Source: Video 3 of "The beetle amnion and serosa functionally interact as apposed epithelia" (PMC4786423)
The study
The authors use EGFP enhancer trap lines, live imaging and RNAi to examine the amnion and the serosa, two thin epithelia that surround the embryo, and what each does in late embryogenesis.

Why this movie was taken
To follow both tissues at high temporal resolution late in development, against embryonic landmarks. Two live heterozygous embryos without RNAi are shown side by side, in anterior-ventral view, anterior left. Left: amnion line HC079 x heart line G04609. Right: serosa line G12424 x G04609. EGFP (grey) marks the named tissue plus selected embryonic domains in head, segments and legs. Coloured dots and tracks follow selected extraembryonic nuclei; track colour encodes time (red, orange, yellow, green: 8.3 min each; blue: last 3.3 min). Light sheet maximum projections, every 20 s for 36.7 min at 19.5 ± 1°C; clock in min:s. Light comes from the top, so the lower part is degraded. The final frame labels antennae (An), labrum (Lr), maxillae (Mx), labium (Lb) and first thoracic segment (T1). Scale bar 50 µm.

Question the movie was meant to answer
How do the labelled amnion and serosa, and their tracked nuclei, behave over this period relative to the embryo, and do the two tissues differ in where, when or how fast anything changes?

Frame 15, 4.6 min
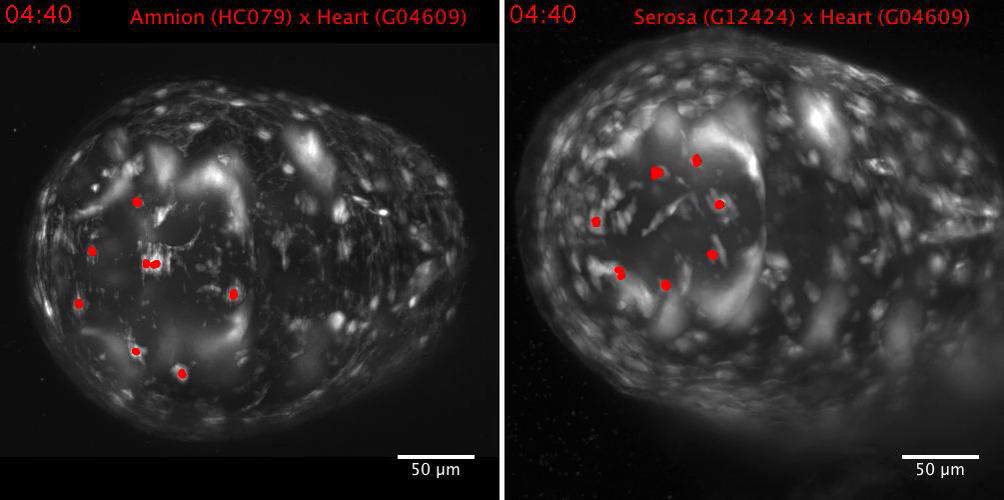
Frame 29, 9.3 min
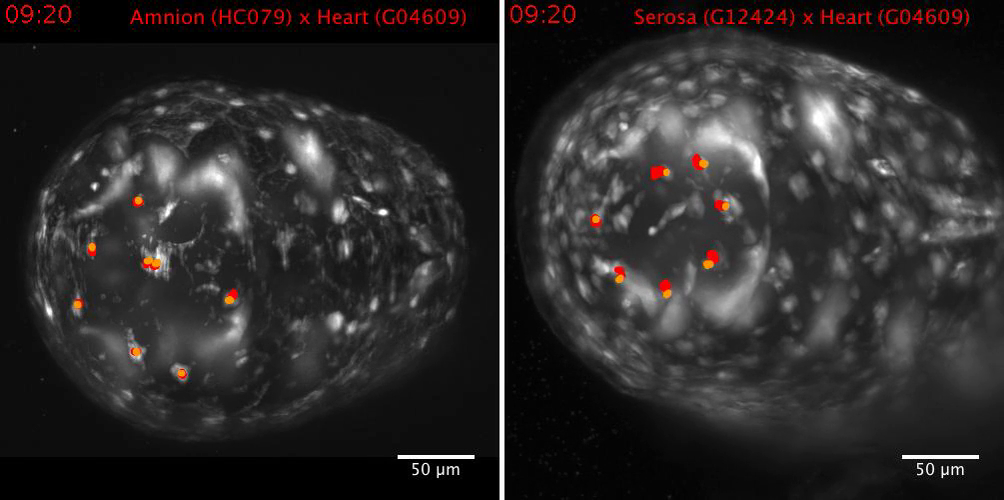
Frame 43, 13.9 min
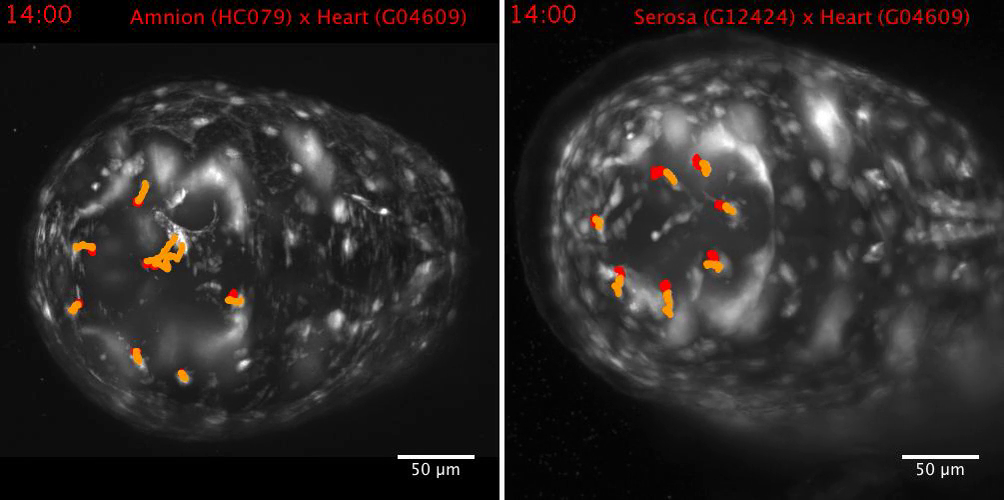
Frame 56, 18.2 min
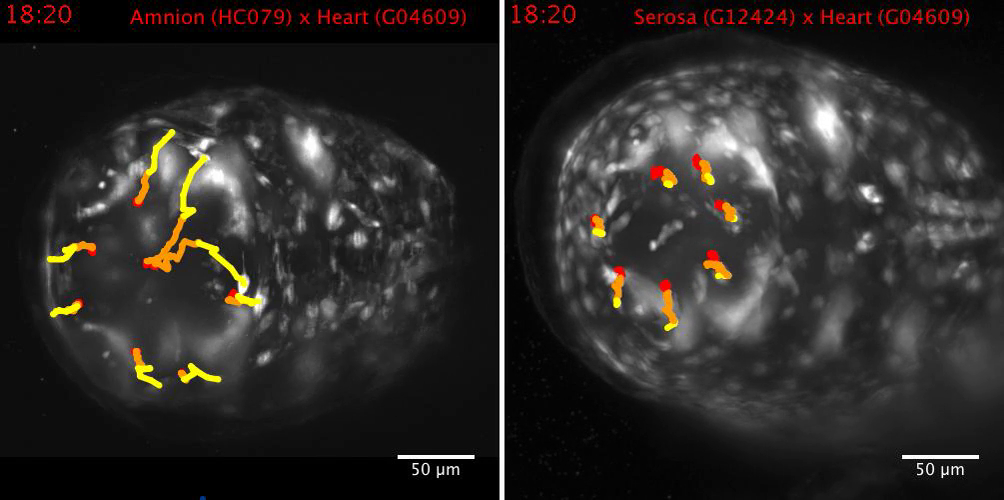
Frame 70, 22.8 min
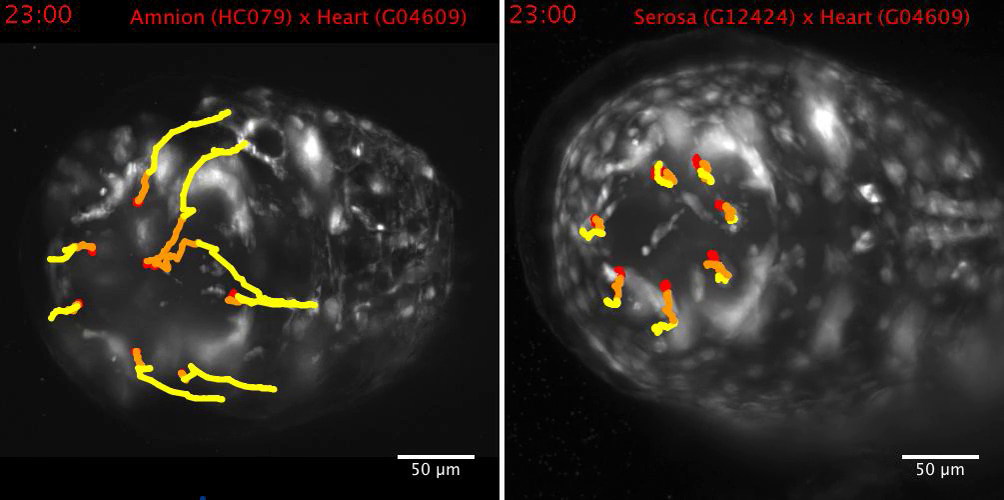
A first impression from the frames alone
The amnion starts opening minutes before an abrupt 20 s detachment of the whole labelled surface from the shell. The midline pair moves from about 12 min and splits after about 15 min, yet the surface leaves the anterior shell by about 11 µm only between 16:40 and 17:00, while head landmarks move far less. Local opening and whole-surface release therefore look like two separate steps. The snap could be failure of a last seal, sudden fluid redistribution, or amnion peeling from the unlabelled serosa. A stage jump is unlikely because the head hardly moves.

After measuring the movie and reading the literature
Embryo's wrapping springs off eggshell after first tear
In one beetle embryo, the inner membrane tears slowly for several minutes, then within one 20-second frame its front and sides jump about 6-15 µm off the eggshell and the tear starts to widen more than ten times faster; in another embryo the outer membrane leaves the shell slowly instead, so the abrupt step is not shown to be a rule.

What cannot be tested comes first. Each embryo carries one label, so the state of the other membrane and the movement of fluid are unknown, and the tear-then-snap order rests on one embryo filmed at 20 s.

Within that embryo the event is real. The amnion's outer edge hardly changes for fifty frames, then retreats on 13 of 13 rays around the bottom, front and upper front at the 50% threshold, by about 6-25 µm, most reliably 6-15. Onset is 16:20-16:40, one frame earlier than stated. Frames 51 and 52 have the two largest frame differences in this panel, while the serosa panel is quiet. Shell outline and an off-embryo speck stay put. The head is pushed back 3-5 µm and partly relaxes, so it is not motionless. A few rays do not move, and some posterior rays do, so near-whole rather than strictly whole surface.

The paper dates opening to 9:00. The one tracked midline pair separates at about 2 µm/min until frame 48, about 8 to frame 51, then about 37 (approximate). The switch to fast opening therefore coincides with the snap, though some acceleration may begin just before it.

Other embryos support release from the shell but not a fixed sequence. In both other movies the amnion's front retreats in one frame before the edge sweeps the head, but frames are 7-10 min apart. In the serosa embryo retreat is gradual, 10-21 µm on 10 of 11 rays, nearly complete before the paper's serosal opening at 20:00, and about 9 min before its edge accelerates. It does not tell us whether its unlabelled amnion had opened.

Two steps are thus seen in one embryo; their mechanism is inferred. Opening of the serosa under tension is the favoured trigger, since the paper finds serosal rupture minutes after the amnion and serosal contraction drives withdrawal. But aligned timing predicts 13:00, and serosal retreat did not wait for visible serosal opening. Loss of adhesion to the cuticle, or amnion peeling from serosa, remain open.

The paper's Figures 4, 4-supplement 1, 5, 6 and Figure 1-supplement 1 show tracks, opening outlines, durations, abdominal pulling and schematics, but not this release. Passages read in four related papers do not describe it. It is a modest mechanical detail of a known rupture; imaging both labels in several embryos at 1-2 s would decide it.

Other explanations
(1) Bilayer loses adhesion to serosal cuticle/shell under contraction, stick-slip in one embryo and gradual in another: 25%. For: serosa embryo and Movie 1 retreat well before sweeping. Against: needs fluid to enter the perivitelline space, source unknown; untested. (2) Amnion peels from an intact serosa as amniotic fluid escapes between them: 20%. For: dark gap outside the amnion in Movie 2 frame 29; paper suggests the cap's attachment to the serosa may differ. Against: paper's bilayer stays apposed, and the serosa itself leaves the shell in the serosa embryo. Untested without both labels. (3) Sample shift or twitch: 5%. Against: fixed outline and speck, lasting change; the staging table puts twitches hours later (PMC4117572, 59.7 h against 52.1 h). The 3-5 µm head movement is the one measurement in its favour. (4) Shrinkage of egg contents under imaging: 5% for the snap; not excluded for slow retreats in the serosa embryo and Movie 1.

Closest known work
Nearest: PMC4786423 (source, opened): same embryo, amnion-first opening, serosa catching up, fast withdrawal, abdominal pulling from the shell. Left as new: the 20-40 s anterior release at 16:20-17:00 in 1 embryo with the change in widening speed, and the slow retreat of the serosa before its visible opening in 1 embryo. PMC3828757 (opened, keyword passages): withdrawal starts with serosal rupture under the head; rapid rupture 'has scarcely been described'. PMC4117572 (opened, passages): staging by first rupture; cuticle adheres to vitelline membrane. PMC11274815 (opened, passages): withdrawal after Tc-zen1 RNAi. PMC9574626 (opened, passages): review of fluid spaces. None of the passages read describes this release; papers were not read in full. PMC12705995: title and abstract only.

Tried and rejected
Global phase correlation locked to static content. Centre-based fixed-threshold edges picked up inner signal. Template tracking of rim nuclei across the snap failed (scores about 0.5), so no cell displacement is claimed. Posterior amnion track tips returned nothing. Serosa rays at 225 and 240 deg first showed 0 to -4 µm because the ray was cut short, and 150-210 deg gave zeros because they crossed the panel border; with borders masked they show -10 to -15 µm, except 135 deg (-2.3). My first-draft statement that the posterior hardly retreats was too strong: several posterior rays do retreat.

